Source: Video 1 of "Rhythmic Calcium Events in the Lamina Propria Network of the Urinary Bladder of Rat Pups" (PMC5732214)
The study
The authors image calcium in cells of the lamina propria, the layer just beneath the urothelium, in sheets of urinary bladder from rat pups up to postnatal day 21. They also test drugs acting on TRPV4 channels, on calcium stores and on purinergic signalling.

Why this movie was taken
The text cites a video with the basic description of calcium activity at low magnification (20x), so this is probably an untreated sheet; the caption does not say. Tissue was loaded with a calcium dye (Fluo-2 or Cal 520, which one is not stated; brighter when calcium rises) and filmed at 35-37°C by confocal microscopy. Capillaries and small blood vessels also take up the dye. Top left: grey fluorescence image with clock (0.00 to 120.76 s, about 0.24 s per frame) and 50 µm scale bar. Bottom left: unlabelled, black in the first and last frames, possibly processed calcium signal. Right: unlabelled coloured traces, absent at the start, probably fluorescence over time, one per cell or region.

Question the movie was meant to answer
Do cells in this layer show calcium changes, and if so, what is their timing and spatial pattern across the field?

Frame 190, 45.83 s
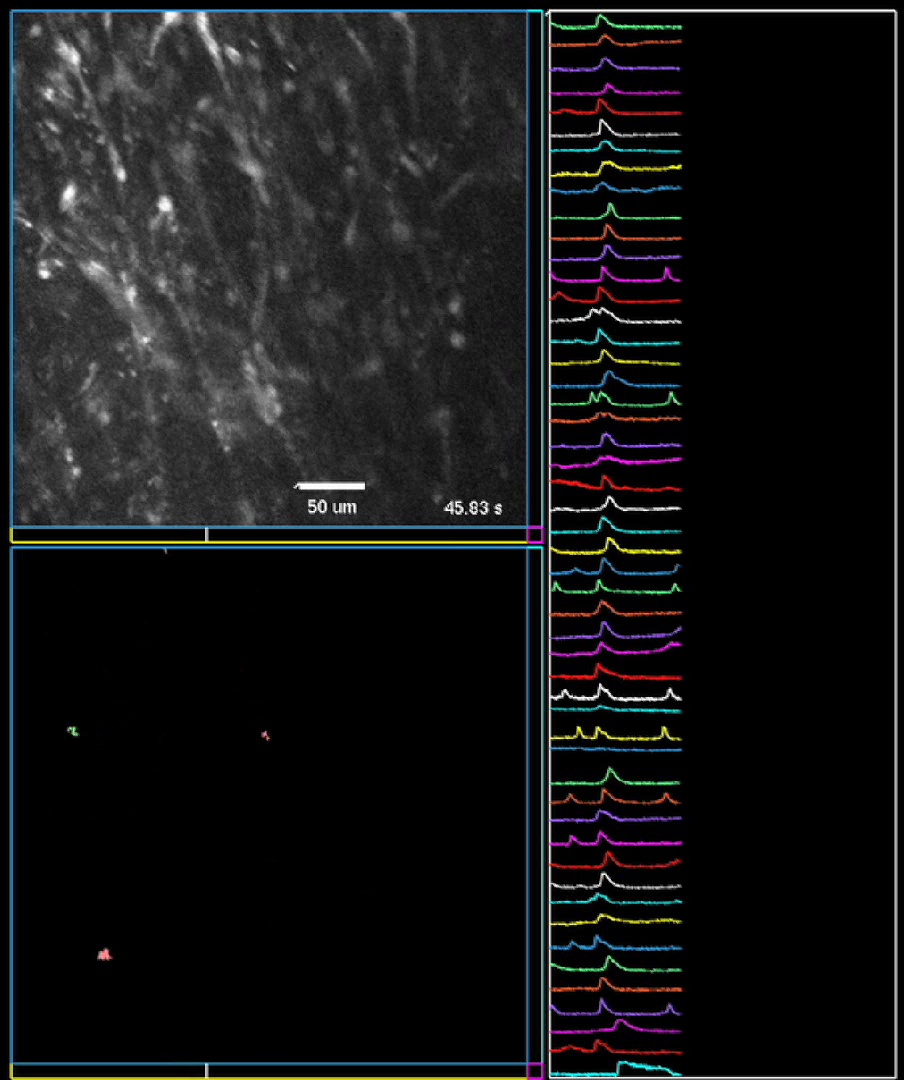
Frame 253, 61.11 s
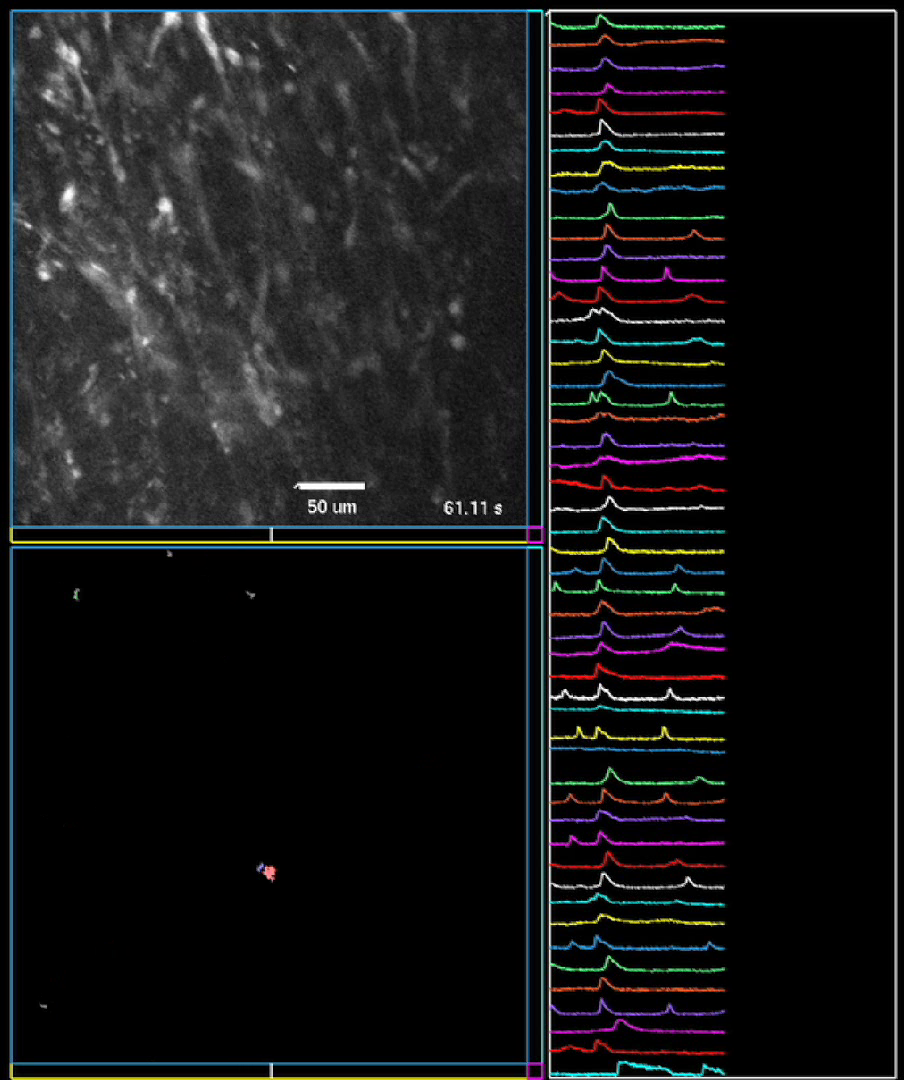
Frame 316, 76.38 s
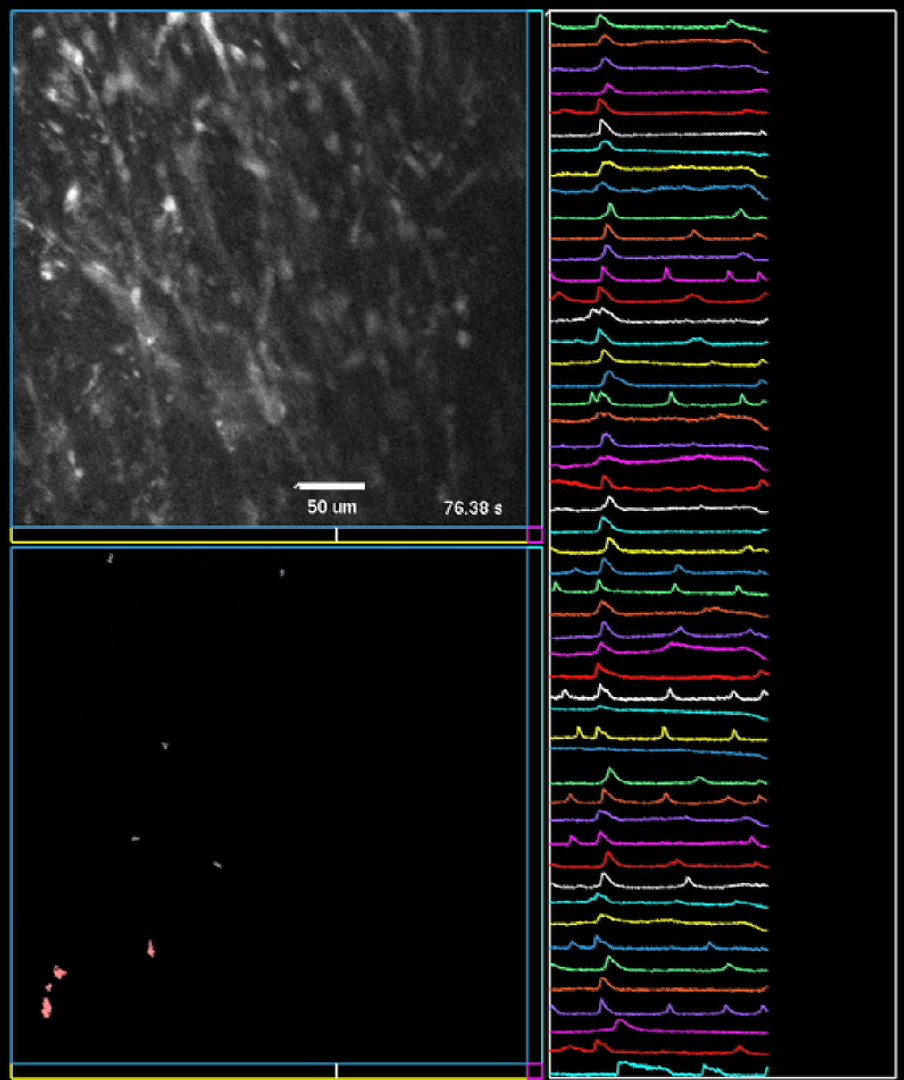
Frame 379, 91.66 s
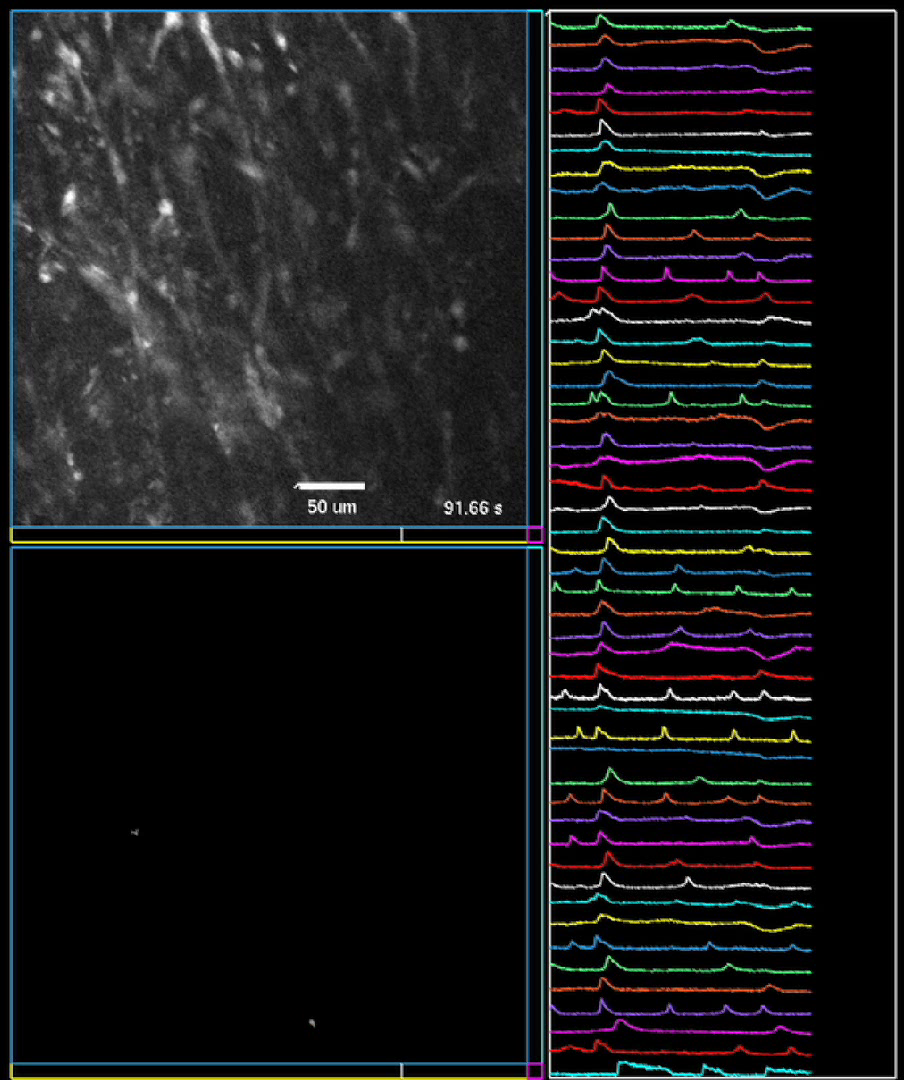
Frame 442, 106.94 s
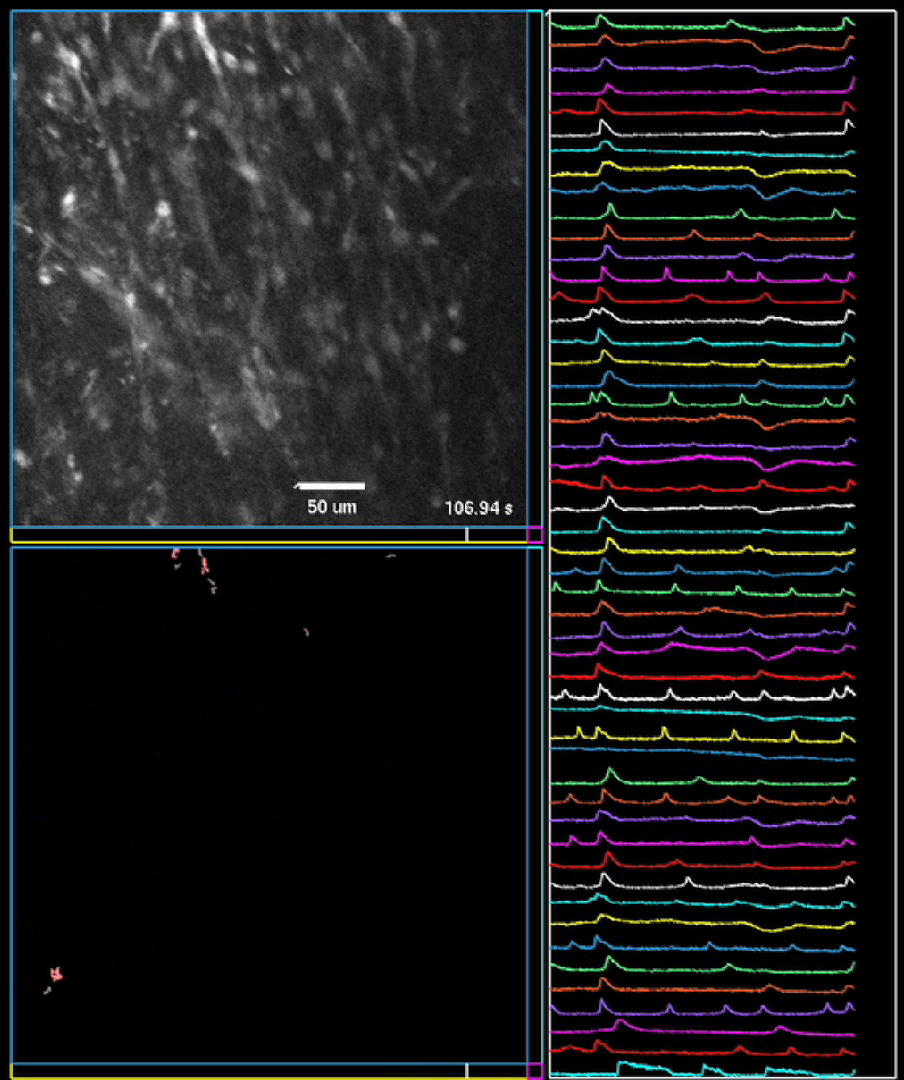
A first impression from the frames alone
A wave seems to reset the clocks of cells it recruits but not of cells it misses. In the traces, at least two cells that fired at about 64-68 s show a further rise at about 75 s with wave two, then fire alone again at about 97-100 s, some 22-25 s after the wave response. Other cells with similar timing at 64-66 s show no clear wave response and fire on their own schedule at about 85 s. The two groups differ in phase afterwards although they had fired nearly together before. This looks like phase resetting of a calcium oscillator (inference), in which the wave response uses up or restarts the same recovery process as a spontaneous transient.

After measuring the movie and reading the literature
Bladder cells pause after a calcium wave
In one sheet of baby-rat bladder, cells swept up by a calcium wave almost all stayed silent for about 20 seconds and then fired again, while many cells on the side that the wave missed fired during that time; whether the wave truly reset each cell's timer is not settled.

Whether a wave resets each cell's clock is not proved here. Recruitment is nearly the same as position in this field, and the test that separates them falls short (p=0.063). There is one tissue and one partial wave; Video2 is the same recording. The timing pattern itself is real.

Lamina propria cells here fire brief calcium transients alone, and three times in two minutes a wave passes through them. Waves one and three cross nearly the whole field. Wave two, at 71-78 s, mostly stops short of the left-hand strip: 3 of 26 sites there answered it, against 43 of 49 to the right.

I digitised the plotted traces, found the cells in the grey image, corrected tissue movement and subtracted local glow. Recruited cells that had fired alone at 54-70 s next fired a median 35.7 s later (n=11); missed cells, a median 20.1 s later (n=13, p=0.0003). Between 79 and 95 s, 1 of 46 recruited sites fired against 16 of 29 missed. After wave one, which the first reader did not use, only 2 of 75 sites fired at 25-38 s, though 28 had fired at 2-15 s and 42 fired at 38-54 s.

The best single reading, at about even odds, is that a wave-evoked transient starts the same recovery as a spontaneous one. Four of five recruited cells that were due to fire soon after wave two skipped that beat, and the next solo is better timed from the wave than from the last solo (SD 4.1 against 6.9 s).

Several measurements go the other way. Reset predicts the next firing better than an undisturbed clock in only 4 of 6 cells after wave two and 7 of 12 after wave one. Five of six right-hand sites that the wave missed were silent too. One recruited cell (site 64) kept its old schedule, and two unrecruited cells (sites 2 and 6) were late. Missed left-hand cells fired as a group at about 85 s. Regional bouts are therefore a serious rival. The authors' particle panel supports the silence after wave one on the right, but not the wave-two contrast. Mechanism is untested.

The paper notes that the third event in Figure 3 left out some cells, but pools intervals and does not analyse timing after waves. Phase resetting is known in gut interstitial pacemakers, and nerve stimulation brings bladder lamina propria cells into step. What is left as new is the quiet period after spontaneous waves in this tissue.

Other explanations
1. Regional timing (probability 0.3): left and right territories fire in loose bouts, and the wave's edge falls on the border.
- For: position stratification; 5/6 right-hand missed sites silent at 79-95 s; sites 2 and 6 fire with right-hand cells; left cells fire together at 84-87 s even after last solos at 48.5-70 s (sites 47, 36, 74).
- Against: right and left fired over overlapping times at 38-70 s, before the partial wave, and silence after wave 1 was almost field-wide.

2. Suppression without reset (0.15): the wave only cancels the due solo and the old clock runs on.
- For: an undisturbed clock with a skipped beat allowed fits 2/6 recruited cells better after wave 2 and 5/12 sites after wave 1; cell intervals vary by several seconds.
- Against: reset fits 4/6 better after wave 2, including sites 1 and 46 by 7-8 s.

3. Mechanical timing (0.04): tissue shifts up to about 6 px at 75 s and returns by about 86 s, when left cells fire.
- Against: left cells fired at similar spacing earlier with little movement. Not excluded.

4. Artefact (0.01).
- Against: events survive motion correction and local background subtraction; no repeated frames.

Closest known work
Nearest opened in this tissue: PMC3541194 (passages). Guinea-pig lamina propria interstitial cells fire asynchronously at 1.58/min and nerve stimulation makes them fire together. Same cell class and an outside drive that brings cells into step; differs in electrical drive, and the passages read do not test when each cell next fires.

Nearest opened for the principle: PMC4740389 (passages). Phase-response curves for gut interstitial pacemakers, with slow waves refractory until about mid-cycle and then advanced by a stimulus. Same kind of behaviour; different organ, electrical pulses and a model.

Source, opened: PMC5732214. Same cells, waves and partial recruitment; no per-cell timing after a wave.

Search openings only: PMC12373179 and PMC2917103 (stochastic calcium spiking), PMC11965341 (p53 phase resetting).

Left as new: the measured quiet period after spontaneous waves in bladder lamina propria, and its near-absence (1/46 firing against 16/29) being confined to the part the wave reached. Cell-level reset is left as a hypothesis.

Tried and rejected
- Motion or focus artefact: rejected. Alignment raised correlation with the reference from 0.81-0.90 to 0.95-0.98 in displaced frames and the events persisted.
- Trace 19 as a recruited cell: rejected after ring subtraction.
- Video2 as a repeat: rejected, same recording.
- First automatic site search: too strict (22 sites), replaced.
- Hand-picked 50 sites: could bias the silence count, so repeated by rule (75 sites; holds) and with the authors' particles (wave-1 silence clear on the right only; wave-2 contrast not shown, 6 left and 4 right; 2 of the 4 are at one top-edge site with slow events).
- All-site wave-1 regression: inconclusive.
- Position-stratified recruitment: not significant, p=0.063. This lowered my probability for reset.
- Reset against undisturbed clock per cell: 7/12 after wave 1, 4/6 after wave 2; indecisive.
- Independent private clocks in missed cells: not supported, since they fire together at 84-87 s. Of 7 missed cells with a period, all fired within 5 s of their due time, but bunched.

